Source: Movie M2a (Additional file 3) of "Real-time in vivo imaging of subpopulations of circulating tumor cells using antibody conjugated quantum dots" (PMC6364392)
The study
The authors grow human pancreatic cancer cells (BxPC3 expressing a fluorescent protein) as solid tumors in the earlobes of nude mice, and image tumor cells in the nearby blood vessels of the living, anaesthetised animals, without surgery, by multiphoton microscopy.

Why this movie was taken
It is part of the imaging of one tumor cell subpopulation, cells carrying the surface marker CD24. Green is quantum dots (Qdot 525) coupled to anti-CD24 antibody and injected through the tail vein. Red is Evans blue in blood vessels; the tumor cells are listed as BxPC3-RFP, so some red could also come from them. Single panel, video rate (about 30 frames per second); the printed clock runs from 0 to 3.333 s. Scale bar 50 µm. The white circle was added by the authors to mark an area of interest. The tumor age is not stated for this movie.

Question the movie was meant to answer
Where are the CD24-labelled cells relative to the blood vessels, and how, if at all, do they move over these few seconds?

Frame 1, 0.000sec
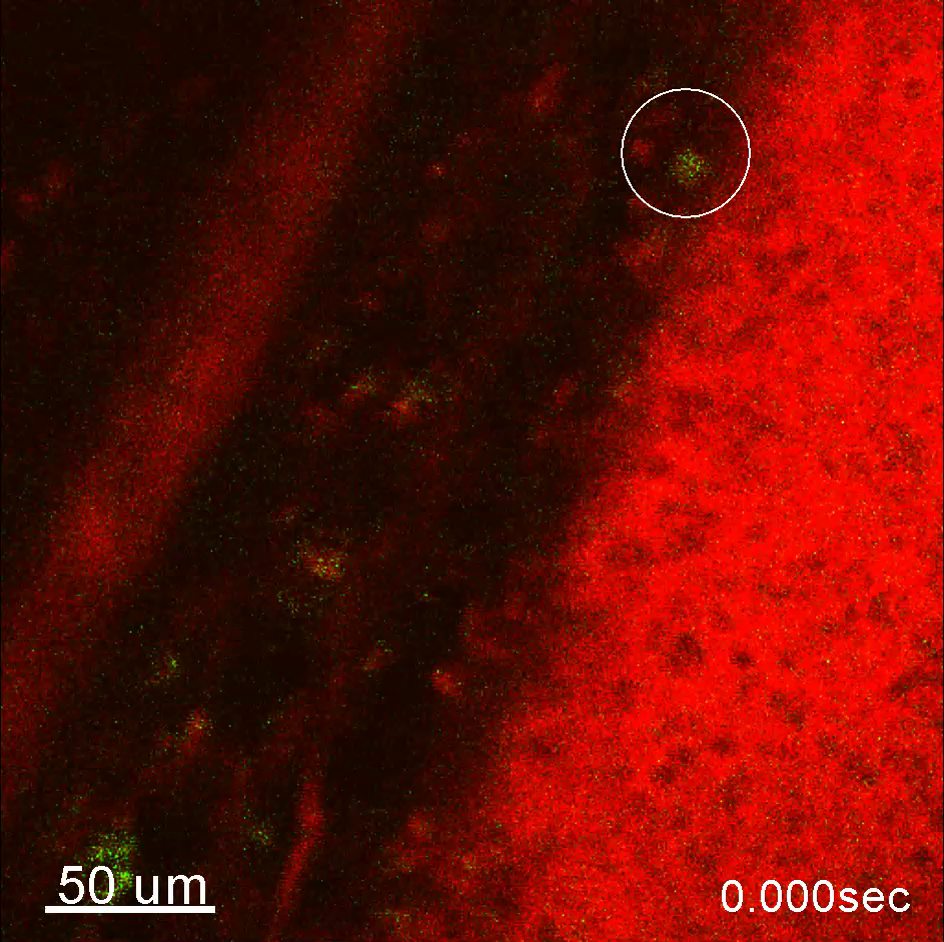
The blood supply of a mouse earlobe bearing a human pancreatic tumor is being filmed, to see whether CD24-labelled cells travel with the blood or stay put. Evans blue binds plasma albumin, so it fills the vessel lumen while blood cells exclude it. The very broad bright region is therefore probably a large vessel, and its many dark spots, several micrometres across, fit blood cells silhouetted against plasma. Tumor RFP could also contribute here; movement of the shadows would favour flowing blood. A narrower, dimmer vessel, roughly 25–30 µm wide, runs nearby, with a capillary-sized segment between them.

CD24 is a lipid-anchored surface glycoprotein that, in other work, binds P-selectin and helps tumor cells adhere to endothelium. Here the anti-CD24 quantum dots mark a few discrete spots, mostly in the tissue between the vessels. The circled one, about 10 µm across and so cell-sized, lies just outside the large vessel's blurred edge; a larger patch lies near the narrower vessel. These may be tumor cells that left or are approaching the blood, but phagocytes that took up quantum dots could look similar. Some spots also carry Evans blue or RFP signal, which these channels cannot separate. One frame cannot show whether anything moves.

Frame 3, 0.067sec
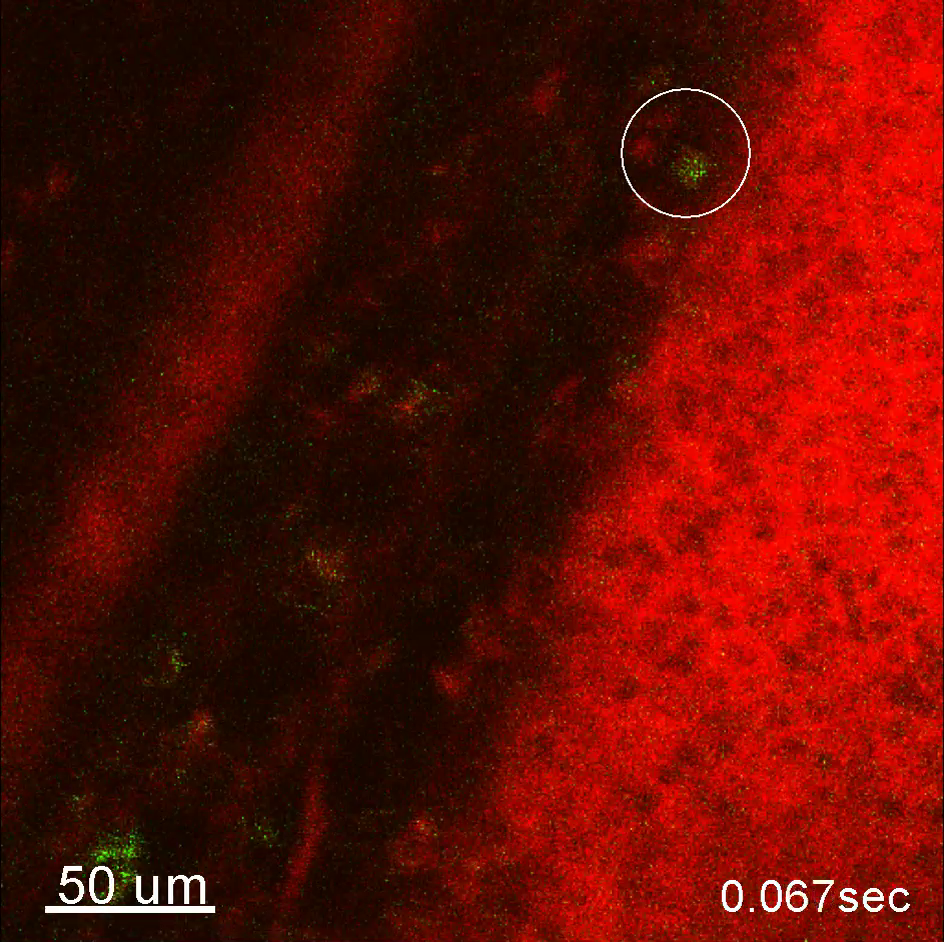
Blood is probably flowing through the large vessel while the CD24-labelled cells beside it hold their places, but not everything in the bright region moves. Many of the cell-sized dark shadows in the Evans blue keep the same sites through 0.067 s, while others between them are replaced completely within 33 ms. The changing ones fit blood cells carried by plasma, probably at a few hundred µm/s or faster; I cannot follow any one of them, so direction is not readable yet. The fixed ones exclude dye but stay put, so they are probably cells stuck to the vessel's near wall or nuclei of wall cells. The changing part still favours a perfused lumen over solid RFP-filled tumor tissue.

The circled cell shifts by only about 1.5 µm, and the larger patch and the capillary shift slightly in the same general direction, so the tissue probably moved as a whole. A cell loose in the stream would have been swept away. The labelled cells are therefore held outside the flow or stuck at its margin, though 67 ms is far too short to reveal crawling. The narrower vessel shows no separate shadows, so its flow remains unknown.

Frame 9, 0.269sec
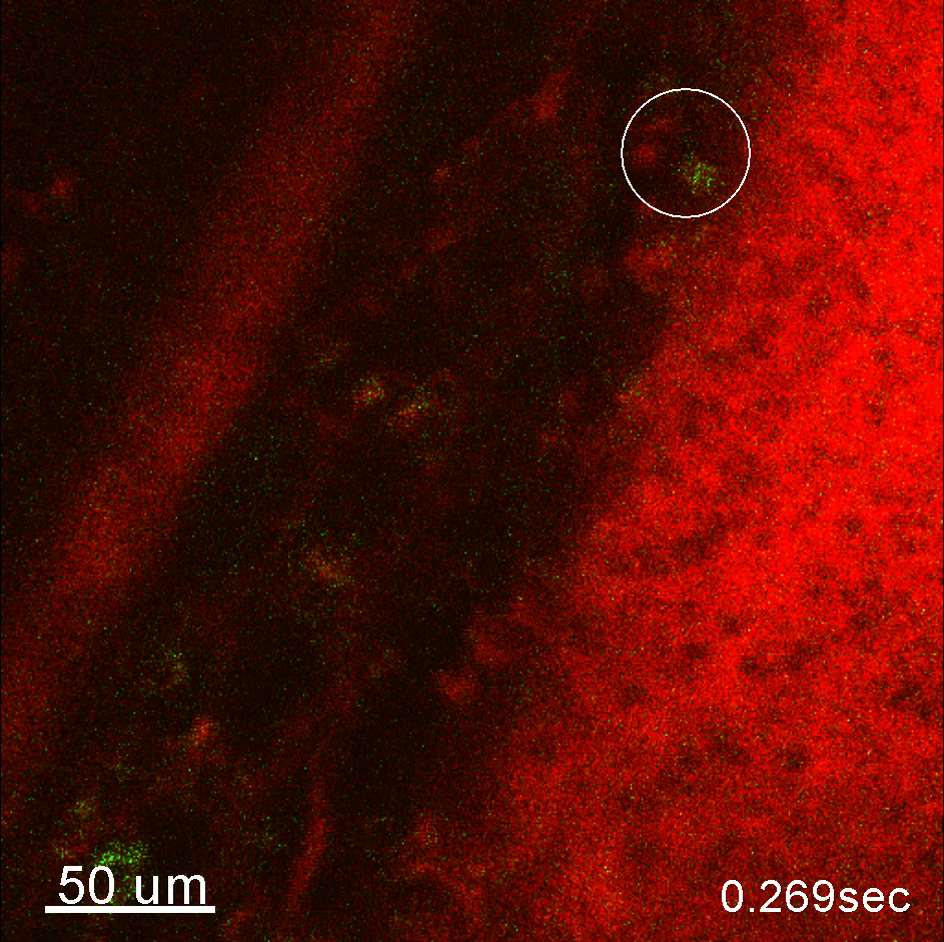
The large vessel stays perfused throughout these 0.2 s, while the CD24-labelled cells beside it remain anchored in the tissue. Part of the shadow pattern in its Evans blue is replaced in every frame without a visible pause. That is time for roughly one or two heartbeats in an anaesthetised mouse, so flow never visibly stalls, though the pattern cannot reveal a pulse or direction. The fixed shadows, about 5–8 µm across, persist among the moving ones and drift about as far as the tissue does, as cells or nuclei held at the near wall would.

The circled cell creeps about 2.5 µm toward the large vessel and along it. The neighbouring spots and capillary move about 1.5–2.5 µm the same way, so nearly all of this is probably breathing or slow drift carrying the whole ear; real migration at that rate would be more than 10 µm per second, far faster than tumor cells crawl in other work. Faint vascular detail near the large vessel's margin sharpens while some labelled spots dim, perhaps because the tissue also shifted slightly in depth. No labelled cell enters the stream.

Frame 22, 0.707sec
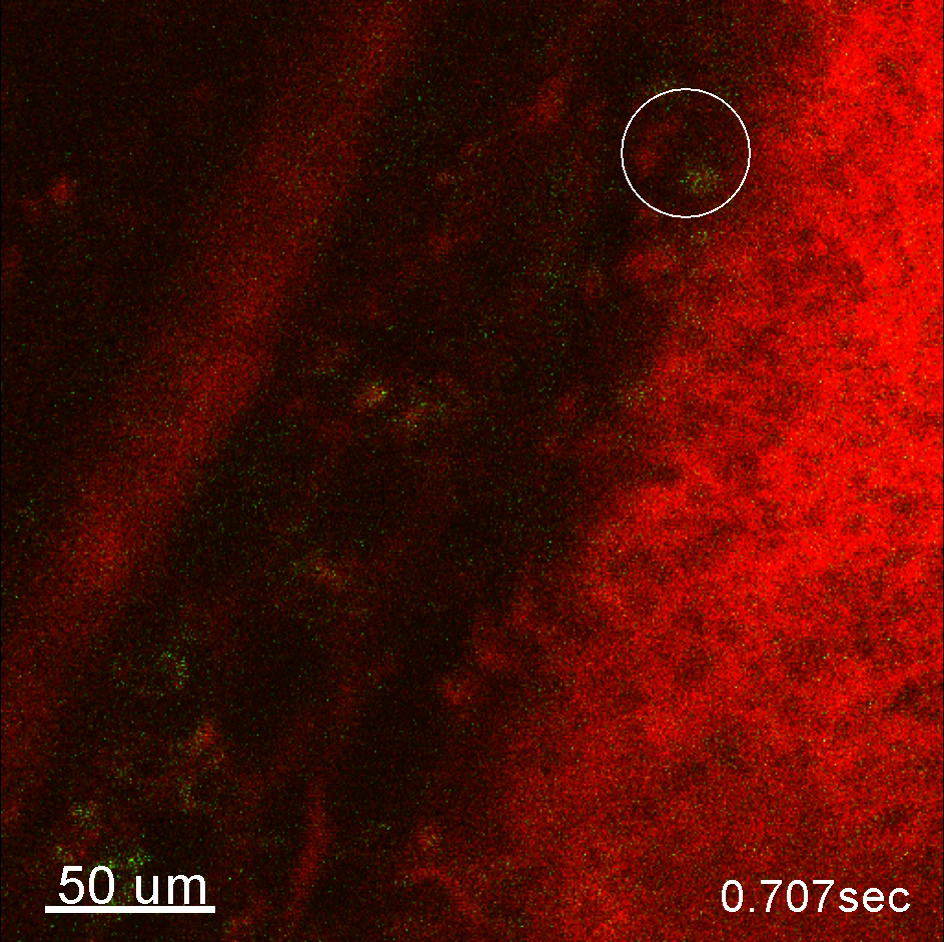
The CD24-labelled cells stay fixed in the tissue while blood keeps streaming past them in the large vessel. The circled cell moves only about 1–1.5 µm in 0.44 s, slower than before, and the neighbouring spots shift by a similar amount in the same direction. This strengthens the case for slow tissue displacement, probably breathing or settling, rather than migration toward the vessel.

The circled cell and the large patch by the narrower vessel grow fainter, while small patches near the large patch strengthen. Because signal falls in some places and rises in others, a small shift in depth explains this better than marker loss or bleaching. Beside the narrower vessel, quantum dots form an open ring about 12 µm across, which can be made out from the start when several frames are combined. A ring of that size suits a surface protein around one cell, though quantum dots inside a phagocyte's margin could look alike.

Some blood-cell shadows turn over from frame to frame while many hold their sites, so a moving stream passes a layer of fixed cells or nuclei at the vessel's near wall. No labelled cell visibly detaches or passes in the stream.

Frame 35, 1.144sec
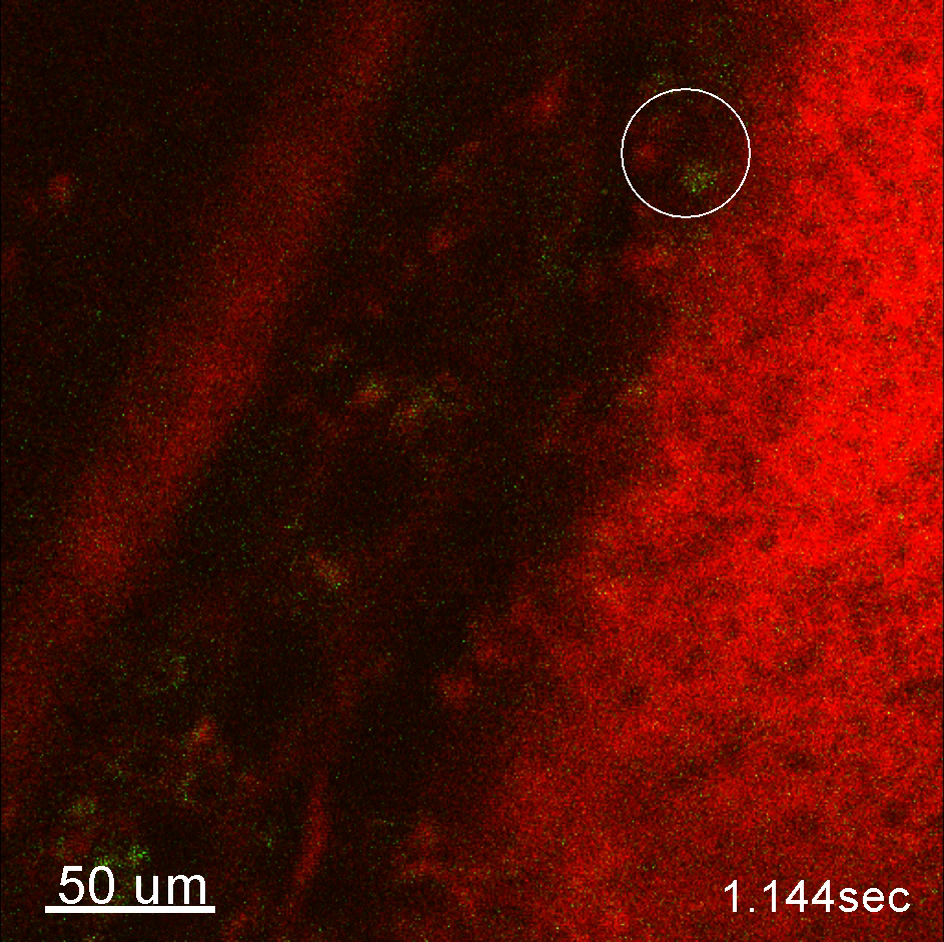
The tissue around the vessels has come nearly to rest, and the CD24-labelled cells have stopped with it while blood still streams through the large vessel. The circled cell holds its position to within about 1 µm over 0.44 s, as do the capillary and most neighbouring spots. Its earlier creep toward the vessel ended together with theirs, which fits passive displacement better than crawling. An anaesthetised mouse usually completes at least one breath in the 1.1 s filmed so far, yet the tissue has moved back by no more than about 1 µm, so slow settling now looks likelier than breathing.

The circled cell's quantum-dot signal brightens again, then fluctuates, so its earlier fading was not lasting label loss. The ring by the narrower vessel flickers in single frames but keeps its place and its diameter of about 12 µm, which supports one cell with label around its edge.

In the large vessel, dozens of shadows have now held their sites for over a second while others keep changing. Cells adhering to the near wall or nuclei in it would do this; blood carried past would not. No labelled cell visibly joins the stream. Whether the circled cell sits outside the wall or adheres at the lumen's edge remains unresolved.

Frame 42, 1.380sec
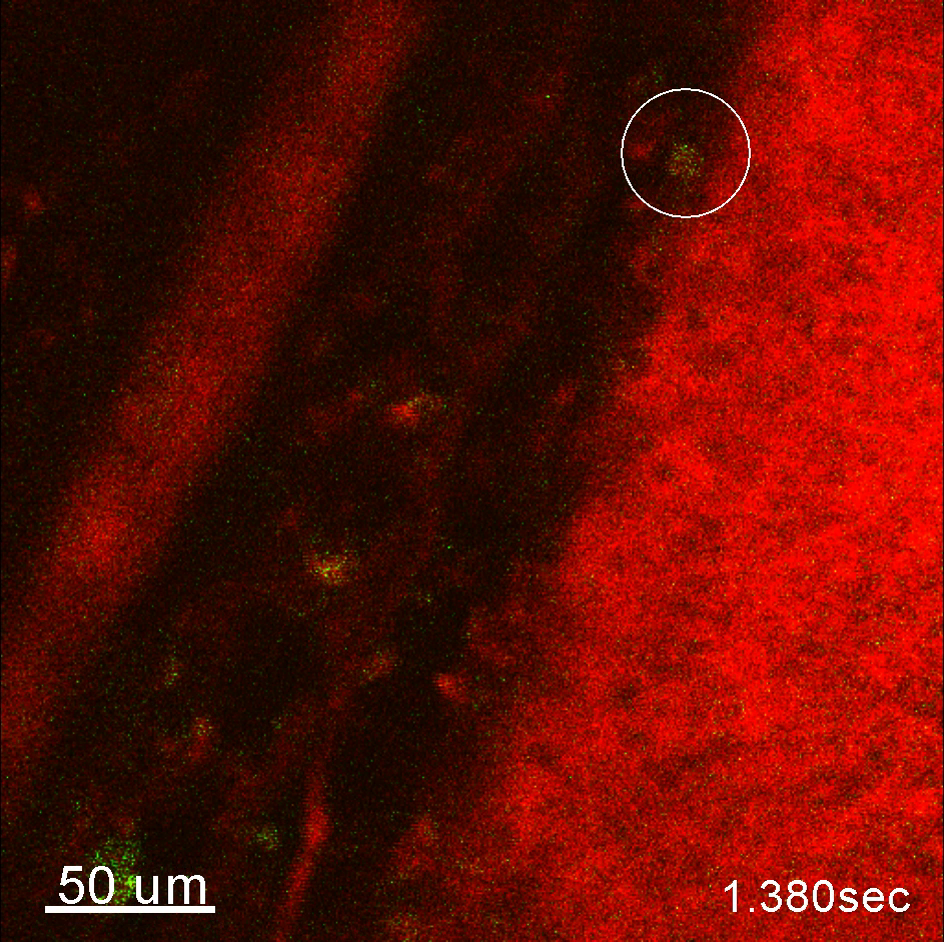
The tissue, drifting only about 1 µm until 1.31 s, gives an abrupt jolt, probably the mouse taking a breath, and displaces the circled CD24-labelled cell. Over two or three frames (under 0.1 s) the cell's patch jumps about 6 µm, reversing its earlier creep toward the large vessel. That is tens of micrometres per second or more, far beyond crawling. The reversal makes breathing likelier again than the slow settling I favoured last time.

The tissue probably also moved in depth. The large vessel's edge advances about 5–10 µm, the narrower vessel and capillary brighten, and some labelled patches strengthen while others fade. Neighbouring spots and the capillary shift sideways only about 0–2 µm, so the circled cell's jump may largely show a different part of it coming into focus, or the tissue may be deforming.

Shortly before the jolt, a quantum-dot-bright speck in the large lumen is replaced 33 ms later by a pair about 60 µm further along, toward the end nearer the large patch. If these are the same object, blood flows that way at nearly 2 mm/s; one step cannot prove it. The fixed shadows fade as focus changes, and the labelled cell remains at the vessel's margin rather than entering the stream.

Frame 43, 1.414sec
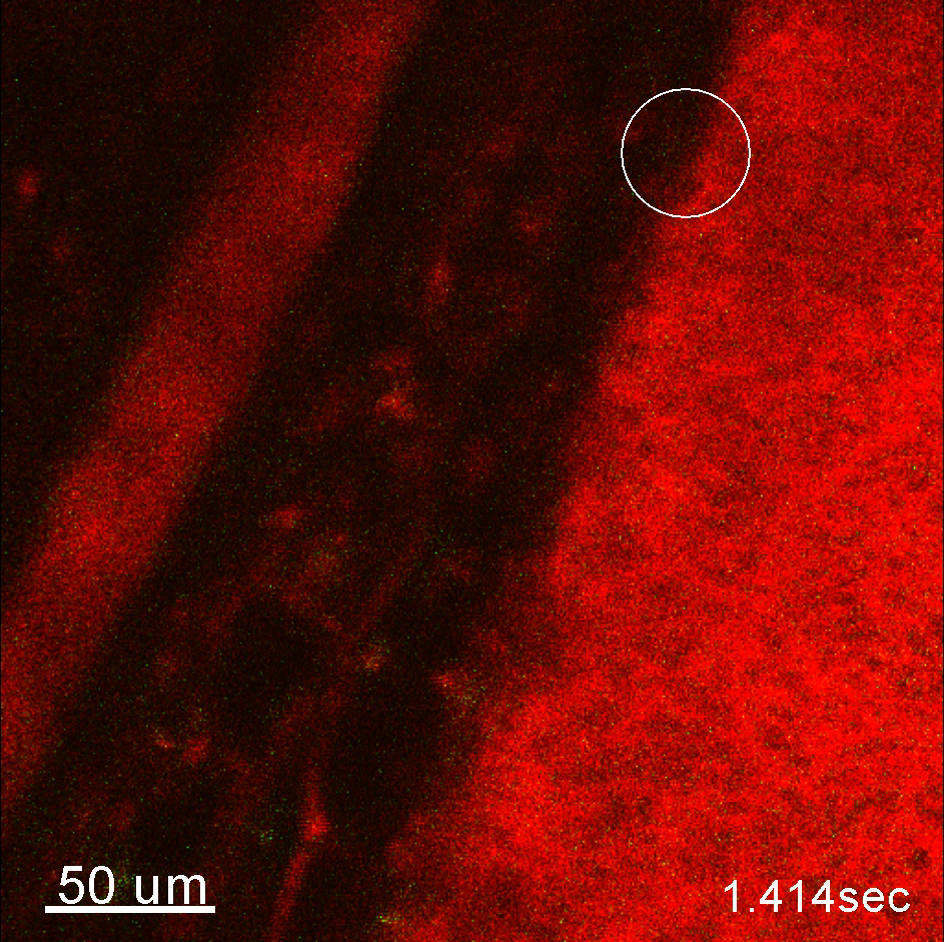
The breath-like jolt now seems to be carrying the tissue through the focal plane, taking the circled CD24-labelled cell out of view rather than releasing it into the blood. Its quantum-dot signal falls almost to background within 33 ms, but the large patch by the narrower vessel and a bright patch between the vessels fade in the same frame. Such a simultaneous loss across separate sites fits a depth change better than detachment or bleaching; the cell's return would confirm this.

The capillary bulge and nearby spots move sideways only about 1–3 µm, so most of the displacement is probably in depth. Both vessel margins sharpen, the large lumen's edge advances another 4–9 µm, and the narrower vessel now looks several µm wider than at rest, probably because the plane cuts a wider level of both. Dilation alone would not hide the labelled cells. The circled cell thus probably lay above or below this level, beside the vessel's curved wall, so apparent closeness to the lumen cannot establish adhesion.

Most of the fixed shadows in the large vessel vanish in the same frame. That places them near the plane left behind, probably at the near wall, with this plane deeper in the lumen. No labelled cell is recognisable in the blood.

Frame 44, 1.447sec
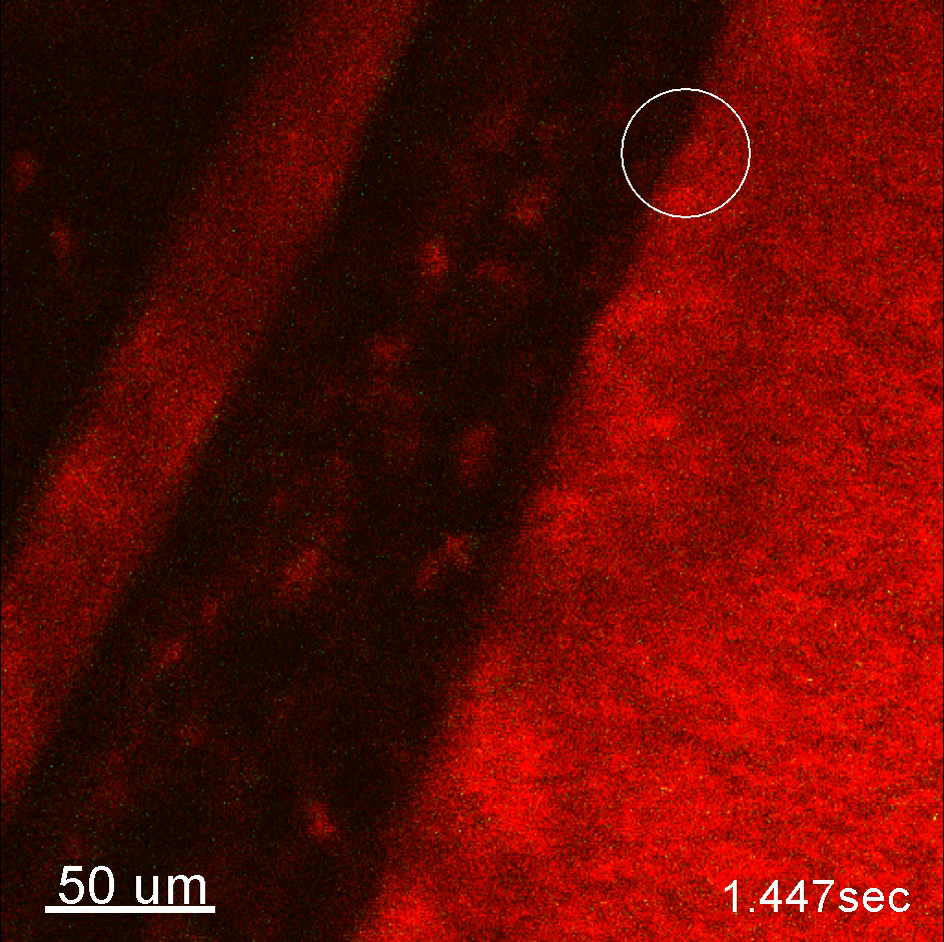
The breath-like movement is still carrying the tissue through the focal plane, and the circled CD24-labelled cell has not returned. Several labelled patches between the vessels and much of the capillary below its bulge fade, while other cell-sized spots emerge, most with Evans blue or RFP signal and little quantum-dot signal. Replacement of one set of structures by another fits a new depth better than bleaching or cell movement.

The matched spots and the narrower vessel also shift about 3–5 µm sideways, whereas the capillary bulge barely moves, so the tissue may be deforming or parts of it changing focus. The large lumen's sharpened edge advances by a further 2–8 µm, probably because its curved wall is cut at a wider level. The narrower vessel now measures about 36 µm against 26 µm before the jolt, as expected if its wider level is cut too. True dilation of both vessels cannot be excluded from width alone, but would not swap one layer of cells for another.

The large lumen's interior dims unevenly, the fixed shadows are gone and only a finer texture remains, as expected deeper in the blood and away from the near wall. No labelled cell is recognisable in the stream.

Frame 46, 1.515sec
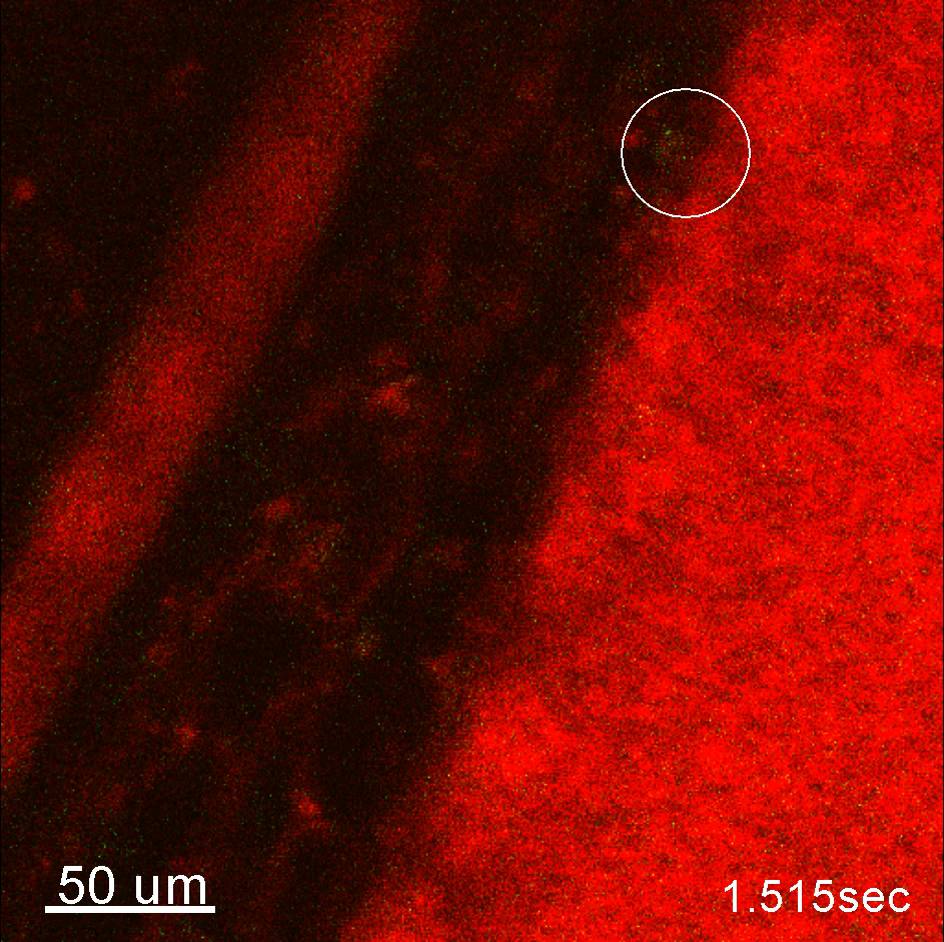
The tissue swings back through the focal plane and brings the circled CD24-labelled cell with it, which supports the earlier view that the cell was hidden rather than released. Little changes in the first 33 ms. Then, within one frame, a faint, grainy patch of quantum dots about 10 µm across reappears in the circle, and other weakly labelled patches return between the vessels along with a fine, net-like vascular pattern. A detached cell would not be expected to return to this place, although a different labelled cell cannot be strictly excluded. This quick out-and-back movement fits a breath.

The upper part of the large lumen's edge retreats roughly 6–8 µm, exposing a dark gap between the cell and the Evans blue-filled blood, and the narrower vessel narrows again by about 5 µm. Shrinkage of both outlines as the labelled layer returns supports a change of level rather than of vessel calibre. At this level the circled cell probably sits outside the lumen, which weakens the case for adhesion inside it. The lumen brightens and its texture coarsens, but with depth changing this fast the altered pattern says nothing by itself about flow.

